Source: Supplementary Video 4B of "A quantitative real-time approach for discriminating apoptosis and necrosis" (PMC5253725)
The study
The authors build a human U251 cell line stably carrying two fluorescent probes and film it live during drug treatments, to follow how individual cells die. One probe is a soluble caspase sensor, ECFP-DEVD-EYFP, in which active caspases cut the DEVD linker and end FRET between the two fluorophores. The other is DsRed targeted to mitochondria (Mito-DsRed).

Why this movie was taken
It belongs to the confocal series on cells treated with hydrogen peroxide (H2O2, 2.5 mM). The file itself carries no treatment label; this comes from the text and file order. It appears to be the ratio view: colour codes the ECFP/EYFP ratio on the printed scale from 0 (magenta) through blue, green and yellow to 2 (red). Imaging settings were adjusted so untreated cells average about 0.5; cleavage of the sensor raises the ratio. Mito-DsRed is not displayed in this view. Images were taken every 15 min; the printed clock (h:min:s) runs from 0 to about 36.5 h. Scale bar 50 µm.

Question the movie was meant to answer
What happens to the caspase sensor's signal and ratio in individual cells after H2O2 is added, and when?

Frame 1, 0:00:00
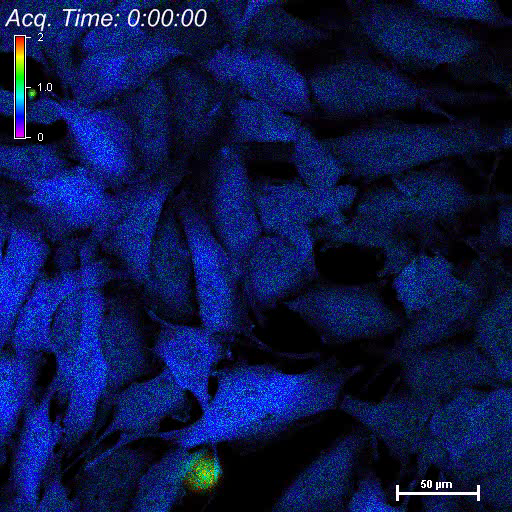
These U251 glioma cells are alive and their executioner caspases are idle. Each cell carries a soluble sensor, ECFP joined to EYFP by a DEVD linker. While the linker is intact, excited ECFP passes energy to EYFP and the ECFP/EYFP ratio stays low. Caspase-3 and -7, normally held as inactive zymogens, cut DEVD once activated, so the ratio climbs while both halves remain inside an intact membrane. If the membrane ruptures first, as in necrosis, the small soluble probe should leak out, and signal would fall without a sustained rise in ratio. Peroxide at 2.5 mM, a severe oxidant load, could push cells either way: it can trigger mitochondrial apoptosis, but it can also deplete ATP and oxidise the caspases' catalytic cysteine, blocking that route.

Here nearly every cell is spread, spindle-shaped or polygonal, with fine processes reaching neighbours, and sits near the baseline of 0.5. Signal strength differs between cells but the ratio hardly does, so this probably reflects unequal sensor expression or thickness in the optical section. One rounded cell, about 20 µm across, already reads well above 1, as does a small fragment elsewhere. These probably died by apoptosis before filming, so they cannot be credited to the peroxide.

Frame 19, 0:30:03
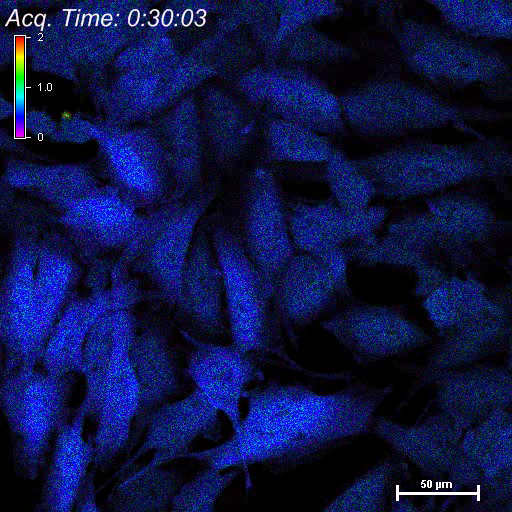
After half an hour the attached U251 cells still hold their sensor, and it remains uncut. Their ratios stay near 0.5, they keep a similar strength of signal, and they remain spread with processes touching their neighbours, so neither caspase activation nor membrane rupture is detectable yet in them. The whole layer has shifted together by about 23 µm, which is a change of field rather than migration.

This calm does not mean the cells are unharmed. Peroxide crosses membranes within seconds to minutes, and in other cells it oxidises peroxiredoxins, damages DNA and drains NAD and ATP well before death shows. This probe would miss those steps, and the movie does not mark when peroxide was added.

The one visible loss is the sensor of the rounded, high-ratio cell beside the large spindle cell. The companion view of the same field still shows a compact Mito-DsRed body where that cell should be after the shift, so it has probably not detached. Cleaved soluble sensor has gone while mitochondrial protein stays, as expected if an apoptotic cell's membrane finally gives way (secondary necrosis). The small high-ratio fragment remains by the same neighbour.

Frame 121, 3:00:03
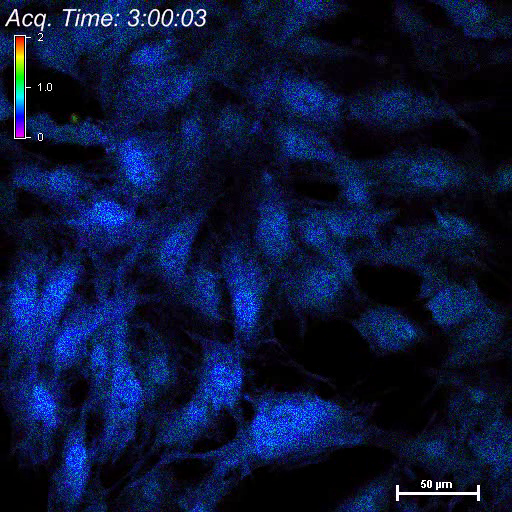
Over these two and a half hours the U251 cells change shape and distribution of sensor without activating executioner caspases. From about one hour, sensor signal fades at cell margins and persists in a central oval roughly the size of a nucleus. The diamond-shaped cell by the large gap loses its pointed ends and shortens from about 53 to 43 µm, and the big spindle cell's tapered end pulls in. In the companion view of the same field, Mito-DsRed stays sharply resolved and the mitochondria change from threads towards beads. That argues against lost focus, so the edges are probably thinning and retracting in injured cells, although a small shift of the focal plane could still dim thin margins. Peroxide disturbs actin and adhesions in other cells, which would fit.

Membrane rupture is less likely: a soluble probe should drain from the whole cell, yet the centres stay strong and no cell empties abruptly.

Ratios drift slightly upward across the whole field, from about 0.47 to 0.52, far short of the fragment's. Caspases usually fire cell by cell, so this shared, gradual shift more likely reflects acidification or oxidative stress dimming EYFP, or EYFP bleaching. Slight partial cleavage cannot be excluded.

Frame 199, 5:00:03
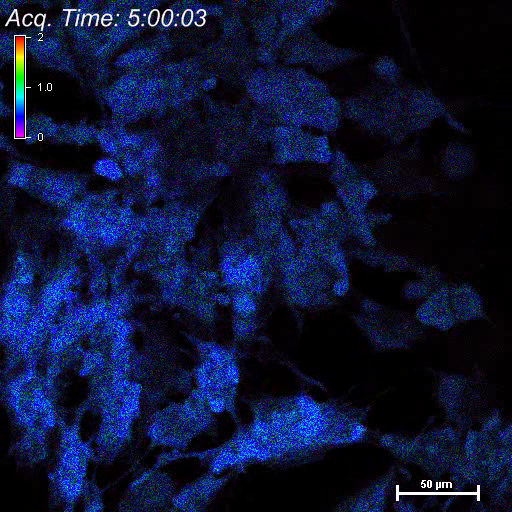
Some U251 cells are now losing their sensor without cutting it, which points to necrotic injury rather than caspase-driven death. The diamond-shaped cell by the large gap drops to a faint remnant between 3:30 and 4:00, as a rounded bleb appears beside it. Near the right margin another cell dims and a balloon-like bleb stands out by 4:30, itself fading by 5:00. Neither cell passes through a high-ratio phase, so the soluble probe is probably escaping through a failing membrane. The companion view supports this: the diamond-shaped cell keeps its Mito-DsRed in place after its sensor has gone, so it has neither detached nor simply left the focal plane. Blebs on other cells still hold uncut sensor; peroxide-driven ATP loss and weakened cortical actin could produce them.

Many remaining cells, especially opposite that margin, keep strong signal near baseline, so timing varies. Their nuclear ovals now blend into evenly filled, sharp-edged bodies. The spindle cell's crisp new tip lies several micrometres inside its earlier one, so part of the earlier margin fading was real retraction. The pre-existing high-ratio fragment has faded away.

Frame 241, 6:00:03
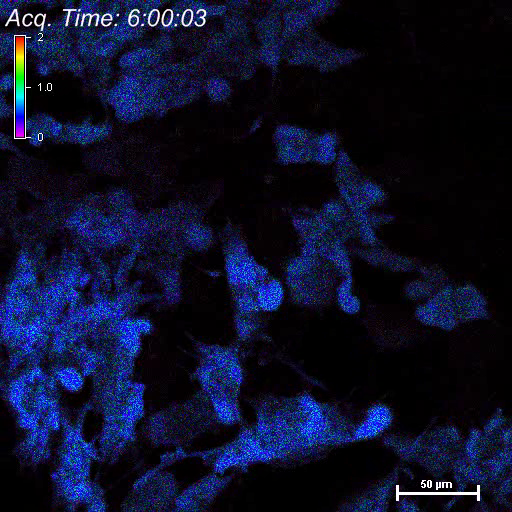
Sensor loss is now spreading through the U251 layer, still without caspase cleavage. The large polygonal cell above the small rectangular one dims in place by 5:30, outline intact, and is gone by 6:00. Its neighbour with the trailing process has already vanished by 5:30, and much of the central sheet follows. Fading within a preserved outline favours leakage of soluble probe through a ruptured membrane over detachment. No cell passes through a high ratio, and faint remnants read low if anything, though weak signal makes their ratio unreliable.

Blebs appear to precede rupture in some cells: one near the upper-left gap, still full at 5:30, is empty with its parent by 6:00. Others are growing, at the big spindle cell's tip and beside the central bright cell, to roughly 15–20 µm and filled with uncut sensor. These few, large, enlarging blebs suggest oncotic swelling, probably from failing ion pumps and a cortex detaching from the membrane. The rectangular cell persists beside emptied neighbours, so rupture remains a cell-by-cell event.

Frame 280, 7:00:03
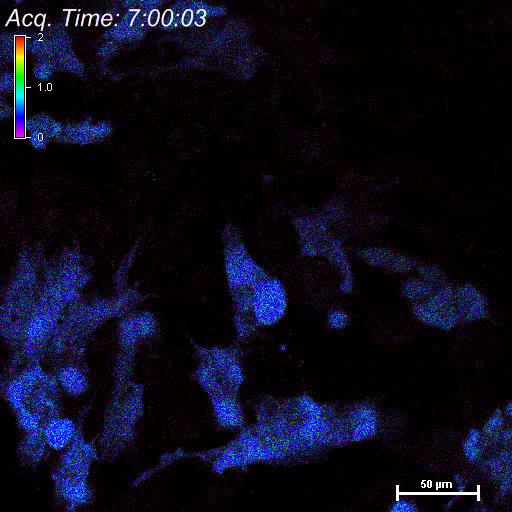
Necrotic loss of sensor is now sweeping through most of the U251 layer, with no surge of caspase activity. The rectangular cell that outlasted its neighbours dims within an intact outline by 6:30 and is empty by 7:00. Much of the upper sheet and the faint central cells have gone by 6:30. Survivors stay near baseline ratio, arguing against slow cleavage building up before rupture. They are not unharmed, though: in the companion view of the same field the big spindle cell has lost roughly half its 5:00 signal by 7:00, which this view hides by brightening its display as sensor is lost.

The central bright cell still confines most of its probe while its bleb grows from about 17 by 22 to about 21 by 30 µm, filled with uncut sensor. That fits continued fluid entry into membrane that has come away from the cortex, and shows that large blebs can precede rupture by at least an hour. Another cell's bleb, on a narrow process, is separate by 7:00 and still holds probe as its parent fades. It probably pinched off and resealed, though an out-of-focus neck could look the same. At the big spindle cell's tip, a dimmer second lobe stands beyond the first at 6:30 and has emptied by 7:00, leaving a blunt end.

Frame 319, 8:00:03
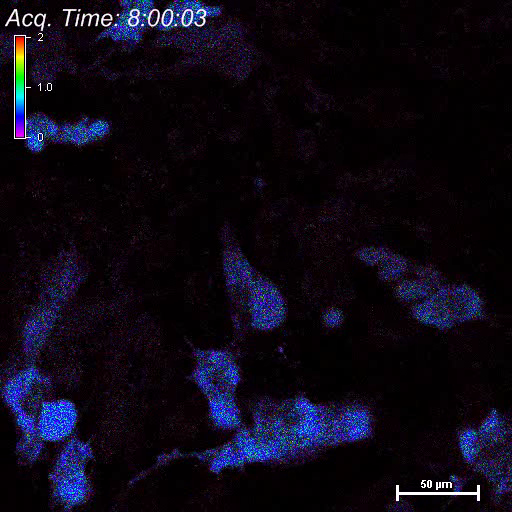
Membrane failure now takes much of the lower-left U251 cluster, still without caspase activation. The branched cell and its narrow neighbour fade within their outlines by 7:30 and are barely visible by 8:00, with no high-ratio phase. The upper of the two round blebs there also empties, while the lower one swells from about 18 to 23 µm and keeps its uncut sensor; its modest dimming is no more than dilution by that growth could cause. Continued fluid entry probably drives the swelling, so neighbouring compartments fail at different times.

The central cell dims from body to bleb while keeping its shape. In the companion view of the same field its bleb has lost about a third of its 7:00 signal by 7:30 and over half by 8:00. This suggests that body and bleb share cytoplasm through an open neck and that the membrane has begun to leak. The better-filled neighbours lose less, about a fifth to a third in the same hour, and Mito-DsRed holds its level, so a general focus change is unlikely.

The separate small bleb still holds some probe although its parent has now emptied. This strengthens the case that it pinched off and resealed, since an open neck should have let it drain too.

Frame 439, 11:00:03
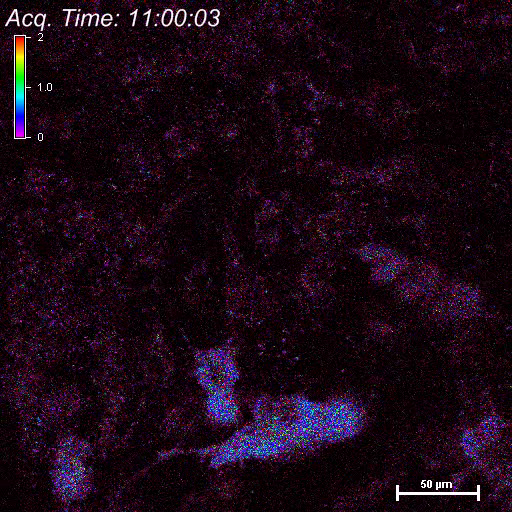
Membrane failure now claims most of the remaining U251 cells, still without a caspase phase, and the probe escapes at different speeds. The uppermost cells and the short cell below them hold uncut sensor at 8:30 but are empty by 9:30. The central tapered cell drains more gradually, leaving only a trace by 10:00. The round lower-left bleb swells slightly to roughly 25 µm by 8:30, then dims in place to near background by 11:00. Loss within a lasting outline probably reflects limited permeability rather than a burst; a large tear should empty a cell within minutes. The small separate bleb is almost gone by 8:30, so resealing, if it happened, only delayed its failure.

The big spindle cell and its two-lobed neighbour stand out as the best filled, but they are leaking too. In the companion view of the same field the spindle cell falls to about a third of its 8:00 signal by 11:00, a loss this view largely hides by rescaling its display. The lower-left oval and right-hand cells weaken faster. Scattered high-ratio pixels rise with the background as signal falls, so they are better read as noise than cleavage, although small ratio increases would be hard to detect.

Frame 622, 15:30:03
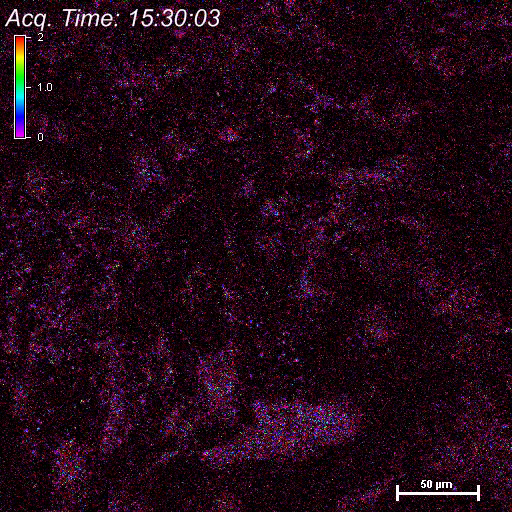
The last sensor-bearing U251 cells are losing what little probe they have left, with no caspase phase. The right-hand group fades to near background by about 13:00, as does the cell at the right margin. The two-lobed cell and lower-left oval dim over several hours to faint patches by 15:30. The big spindle cell lasts longest, keeping its outline, but the companion view shows its signal halving roughly every two to three hours to a few per cent of its early level. None rounds up, fragments or shows a sustained ratio rise, although the ratio is now too noisy to exclude modest cleavage.

These gradual declines contrast with earlier losses completed within about an hour. They probably reflect slow leakage through a partly permeable membrane, but probe degradation, acidification or bleaching could contribute. Bleaching alone does not easily explain the different timing between cells.

Faint shapes persist where cells emptied hours ago. They increasingly coincide with the mitochondria seen by Mito-DsRed in the companion view, so they are probably attached corpses whose mitochondria contribute a weak residual signal. They stand out more as the display brightens, so this is not recovery.

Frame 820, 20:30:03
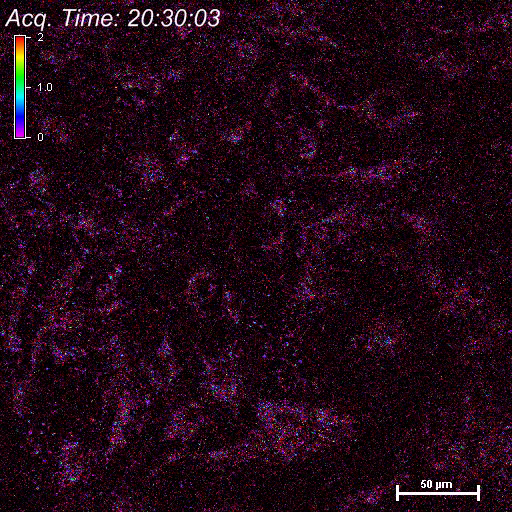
The big spindle cell, the last U251 cell with a recognisable cytoplasmic signal, now loses the final few per cent of its probe, again without a caspase phase. Its faint body dims and stays evenly filled until about 18:00, then becomes patchy, and by 20:30 only a weak, uneven remnant marks its outline. The two-lobed neighbour shrinks to a faint patch strongest along its lower edge. Neither rounds up, fragments or holds a raised ratio, although signal this noisy could hide modest cleavage. A decline over hours fits slow leakage, with probe breakdown or bleaching possibly contributing.

The other corpses barely change, and several now appear as rims around dark ovals roughly the size of a nucleus. The companion view of the same field explains the pattern: Mito-DsRed persists in perinuclear mitochondria, and these rims, the two-lobed cell's lower edge and the spindle cell's patches all coincide with it. What remains is therefore probably bleed-through from Mito-DsRed, mitochondrial autofluorescence or protein bound there, rather than free sensor. Its ratio says little about caspases, whereas mitochondrial protein retained in sensor-free cells supports necrosis in place over detachment.

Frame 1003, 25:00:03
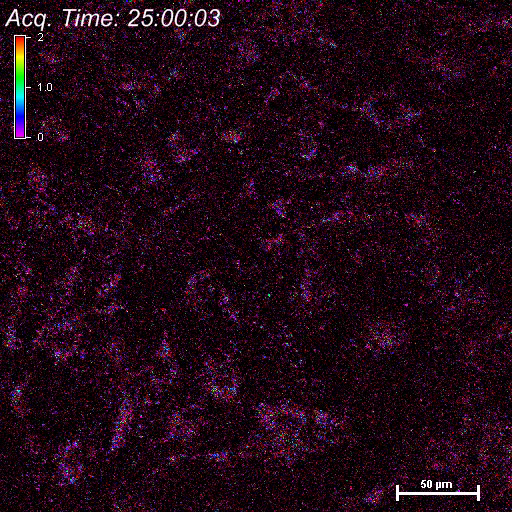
The U251 layer is now essentially a field of attached corpses, and very little happens over these four and a half hours. The big spindle cell's remnant keeps almost the same weak level; its upper edge and tip stand out because its mitochondria lie there, as the companion Mito-DsRed view shows. Its two-lobed neighbour and the rims around nucleus-sized dark ovals keep their places and shapes, again following retained mitochondria. A thin, curved line in the lower-left cluster, which coincides with a row of Mito-DsRed-labelled mitochondria along a cell process, also persists through the noise.

No remnant migrates, rounds up or regains a filled cytoplasm, so nothing suggests a surviving cell that is still making sensor. Dead cells without ATP cannot remodel their adhesions, which may be why the remains stay fixed. Isolated high-ratio pixels flicker without building up in any cell, so they are not evidence of late caspase activity. With so little probe left, though, the sensor can no longer test for it; the case for necrosis rests on the earlier losses at low ratio, together with the retained mitochondrial marker.

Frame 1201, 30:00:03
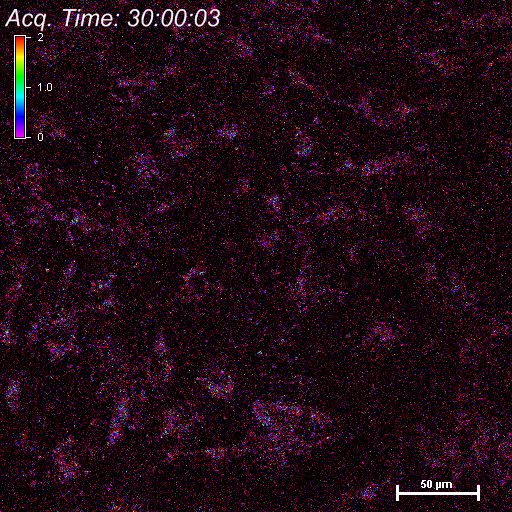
The U251 layer stays dead and essentially unchanged over these five hours. The big spindle cell's patchy remnant, its two-lobed neighbour and the rims around nucleus-sized dark ovals all keep their form. They move only a few micrometres together, which is a shift of the field rather than migration. No cell refills with sensor, spreads, divides or enters from outside the field, so the layer shows no sign of recovery.

The remnants' persistence adds something: freely soluble probe should have kept draining from leaky corpses, whereas this weak signal has nearly levelled off. It still follows the Mito-DsRed-labelled mitochondria of the companion view, whose own signal is equally stable. What remains is therefore probably bleed-through from that marker, mitochondrial autofluorescence or protein fixed there, although noise and display scaling could hide a slow decline. Mixed ratio values flicker within each remnant without a lasting rise, so they give no evidence of late caspase cleavage, nor can such faint signal rule it out.

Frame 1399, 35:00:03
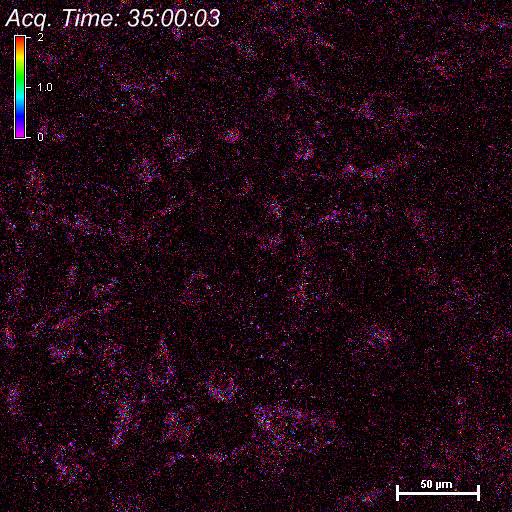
The U251 layer remains a field of fixed corpses, and no new event stands out over these five hours. The big spindle cell's remnant, its two-lobed neighbour and the rims around nucleus-sized dark ovals persist with little net loss, moving only a few micrometres together. This longer plateau, with the remnants still lying over Mito-DsRed-labelled mitochondria in the companion view, strengthens the view that the remaining signal belongs to immobile mitochondrial remains rather than freely leaking sensor. The thin line in the lower-left cluster, a row of such mitochondria, also persists.

No cell refills with sensor or holds a raised ratio, so recovery and late caspase activity are both unsupported, although this faint signal cannot exclude the latter. The movie's informative phase was the early one: most cells lost uncut sensor between about 4 and 8 h, with stragglers draining later, which fits caspase-independent necrosis under severe oxidant load.

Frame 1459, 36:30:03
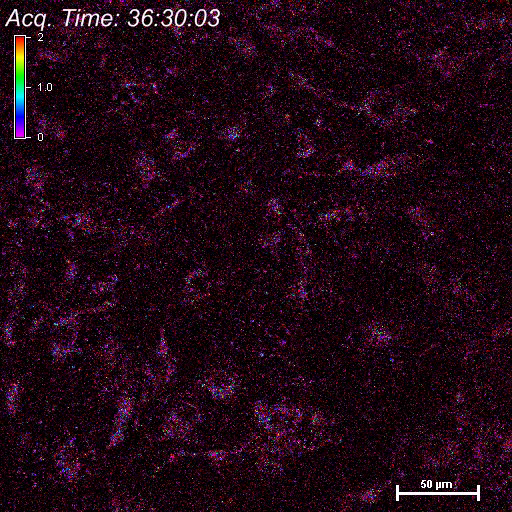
The U251 layer ends the movie as it has been for hours, a field of attached corpses with no detectable recovery or late caspase activity. Over this last hour and a half the big spindle cell's remnant, its two-lobed neighbour and the rims around nucleus-sized dark ovals keep their places and forms. Thin cell processes come in and out of view only as much as the noise does. Such stable remains fit immobile mitochondrial material better than probe still leaking out.

For most cells, then, the sensor's answer is loss of signal without a preceding sustained ratio rise, spread over hours because each membrane failed at its own time. That supports caspase-independent necrosis, probably from oxidative damage and energy failure; in retinal pigment epithelial cells peroxide likewise drains ATP and kills without caspase-3 cleavage [PMC3877549]. The slow, dim stragglers are less certain, since modest cleavage could hide in their noise. This view does not show Mito-DsRed, but the companion view of the same field does: mitochondria stay in the emptied cells to the end, which separates necrosis in place from detachment.

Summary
The U251 cells carry a soluble sensor whose ECFP/EYFP ratio rises when executioner caspases cut its DEVD linker. The probe stays inside a cell only while the plasma membrane holds, so the movie follows both cleavage and leakage. At 0 h the attached cells are spread and near the 0.5 baseline; one rounded, high-ratio cell was probably already apoptotic and by 0:30 has lost its sensor but, in the companion Mito-DsRed view of the same field, not its mitochondria. Until about 3 h the cells keep uncut sensor, with only a slight shared ratio drift, while margins retract. From about 3:30 individual cells dim, and some form large round blebs. Most lose their probe between 4 and 8 h, often within an intact outline, as expected if membranes become permeable. The big spindle cell and a few neighbours drain over many more hours; this view's rescaled display makes them look fuller than they are. After about 20 h only faint, fixed remains persist, lying over retained mitochondria, with no sign of recovery. Oxidative damage and energy failure probably drove this necrotic death, though neither was measured.

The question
In most cells the sensor signal disappears without a preceding sustained ratio rise, mainly between about 4 and 8 h on the movie clock. Mean sensor signal in the companion view halves between 4 and 6 h and is about a seventh of its 4 h level by 8 h. This fits caspase-independent necrosis, and Mito-DsRed retained in the emptied cells shows that they did not simply detach. Filled, low-ratio cells at 5:00 and largely emptied ones at 8:00 to 11:00 show it best. The movie answers clearly for cells that emptied early, less so for stragglers after about 9 h, whose noisy ratios could hide modest cleavage. The treatment is inferred, the time of peroxide addition is unmarked, and no untreated control appears here.

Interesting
First, large blebs holding uncut sensor enlarge for an hour or more before emptying, and one apparently separate bleb outlasts its parent. This could mean oncotic swelling, which in ATP-depleted cells drives blebbing and then rupture [PMC3513597], and resealing of pinched-off membrane. I am moderately sure of the order, less of the pinching. Z-stacks with a membrane dye and propidium iodide, and osmotic protection, would test it.

Second, neighbours fail hours apart. Some empty within an hour, whereas the strongly labelled spindle cell loses signal gradually from about 5 h, halving roughly every two hours. Cells may differ in antioxidant capacity or leak size, but strong expression also delays apparent loss. The staggering is clear, its cause unknown. Single-cell peroxide and ATP sensors, catalase manipulation and normalised decay rates would separate these.

Third, the weak remnants level off, some as rims around nucleus-sized dark ovals, and match the perinuclear mitochondria of the companion view. Bleed-through from Mito-DsRed, mitochondrial autofluorescence or bound protein could produce them; a mitochondrial source is well supported, its nature is not. Treated cells lacking either probe, and spectral imaging, would distinguish them.

